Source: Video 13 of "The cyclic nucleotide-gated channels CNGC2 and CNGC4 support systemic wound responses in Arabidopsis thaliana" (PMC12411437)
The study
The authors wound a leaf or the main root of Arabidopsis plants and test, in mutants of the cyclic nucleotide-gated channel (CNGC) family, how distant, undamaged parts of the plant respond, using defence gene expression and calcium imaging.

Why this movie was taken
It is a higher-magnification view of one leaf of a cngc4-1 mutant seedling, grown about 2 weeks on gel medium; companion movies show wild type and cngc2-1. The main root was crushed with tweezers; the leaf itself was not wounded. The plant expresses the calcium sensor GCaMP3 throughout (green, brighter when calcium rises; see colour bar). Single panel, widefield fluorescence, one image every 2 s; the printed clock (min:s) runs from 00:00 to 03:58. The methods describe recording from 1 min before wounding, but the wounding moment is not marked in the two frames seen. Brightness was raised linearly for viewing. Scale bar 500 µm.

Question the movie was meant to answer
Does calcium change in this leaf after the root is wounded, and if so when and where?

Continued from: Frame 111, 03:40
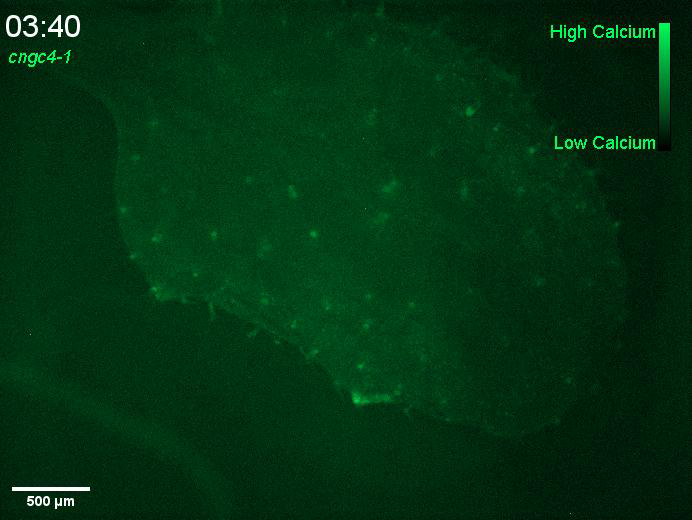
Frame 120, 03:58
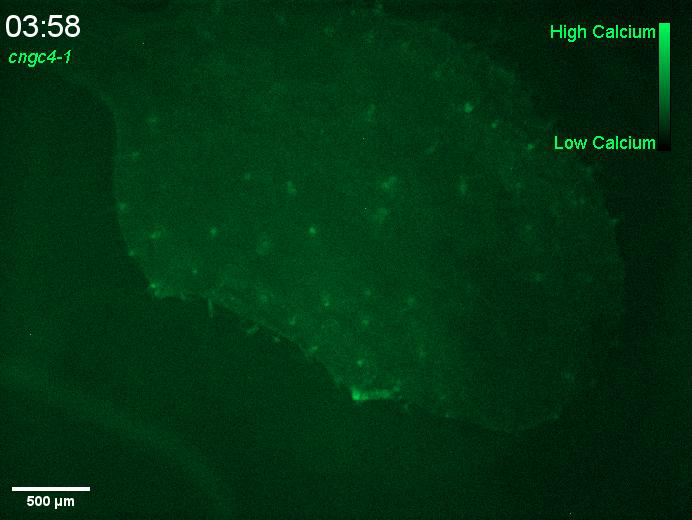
The leaf ends the recording at rest, with its cells apparently holding calcium near the starting level: over these 18 s GCaMP3 stays dim and even, no vein lights again, and no trace of the distal patch stands out from the blade. The blade drifts another 20–25 µm or so, and some points soften while others stay sharp, so a slight focus change explains their dimming better than calcium does.

For this mutant leaf, the answer is one transient wave. Calcium rose in the side veins about 12 s after the presumed root crushing, reached the distal veins within roughly another 15 s, spread a short way into flanking tissue, then cleared, last near the distal margin. Normal CNGC4 function is therefore not essential for receiving the signal or ending it. CNGC2 or glutamate receptor-like channels may carry the calcium entry, but whether losing CNGC4 alters its size, speed or duration needs the wild-type comparison.

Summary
Damage in one part of an Arabidopsis plant can alert distant leaves through the vasculature, and calcium entering the cytosol is an early sign of arrival. This *cngc4-1* leaf was at rest for the first minute. At 01:00 it jumped, probably as the root was handled. At 01:12 GCaMP3 first reported calcium rising, in side veins spread over more than 1 mm that began within about 2 s of one another. The visible front then advanced through finer veins at roughly 0.1 mm/s, reaching distal veins by 01:28. That is too fast for simple diffusion, so bulk flow or a self-renewing relay probably carried the trigger; work on other Arabidopsis seedlings favours bulk flow of amino acids (PMC9586480).

From about 01:32 the signal spread at only 2–3 µm/s into cells flanking the veins, while early veins recovered. By 01:46–02:02 the patches were hollow, because inner cells had recovered while outer ones stayed raised, and the mid-blade fronts stalled. Tissue near the distal margin rose later, filled small enclosed pockets until about 02:22, and cleared last, probably through pumps and exchangers. By 03:40–03:58 calcium was close to its starting level, and no second wave appeared.

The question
Yes: calcium changes in this unwounded leaf. It rises first in side veins at 01:12, then in finer and distal veins by 01:28, and afterwards in flanking tissue, with peak spread around 01:42–02:02. Frames at 00:00 and 00:58 show rest, 01:20 the vein response, 01:46 the outward spread, 02:22 the distal remainder and 03:58 recovery.

The movie answers clearly whether, where and when on the clock. It answers only partly how long after wounding, because the crush is out of view and its time is inferred from the jump. Companion movies support that inference: the wild-type and *cngc2-1* leaves also jump at 01:00, and in a whole *cngc4-1* plant the wounded root brightens by 01:04. This leaf shows that normal CNGC4 function is not essential, but not whether the response is normal. The single wild-type leaf first responds nearer 01:20, in its midrib, but its distance from the wound and its brightness scaling may differ. A verdict needs measured traces from several wild-type and mutant plants.

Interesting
First, recovery starts beside the veins and follows the rise outward (01:46–02:02). Those cells may desensitise or clear calcium while the trigger is still near, or the trigger may be removed at the vein. I am confident of the pattern, not the cause. Imaging GCaMP3 with an apoplastic glutamate sensor, or giving a second wound at varied intervals, could separate these.

Second, distal tissue stays raised longer than the early veins: about 40–55 s at half height, against 20–30 s. Trigger may linger where veins end, or cells there may clear calcium slowly. The lag is fairly certain in this one leaf. Repeats, and glutamate applied evenly to the blade, would test clearance directly.

Third, a short stretch of the lower margin, perhaps a tooth or hydathode, nearly doubles in brightness across the recording. It starts brightening before the handling, gains a little at the jump and shows no step when the wave passes, so it is probably not part of the wound response. The leaf drifts steadily throughout, so this edge is most likely tilting or moving into focus. A ratiometric sensor and mock handling would check.

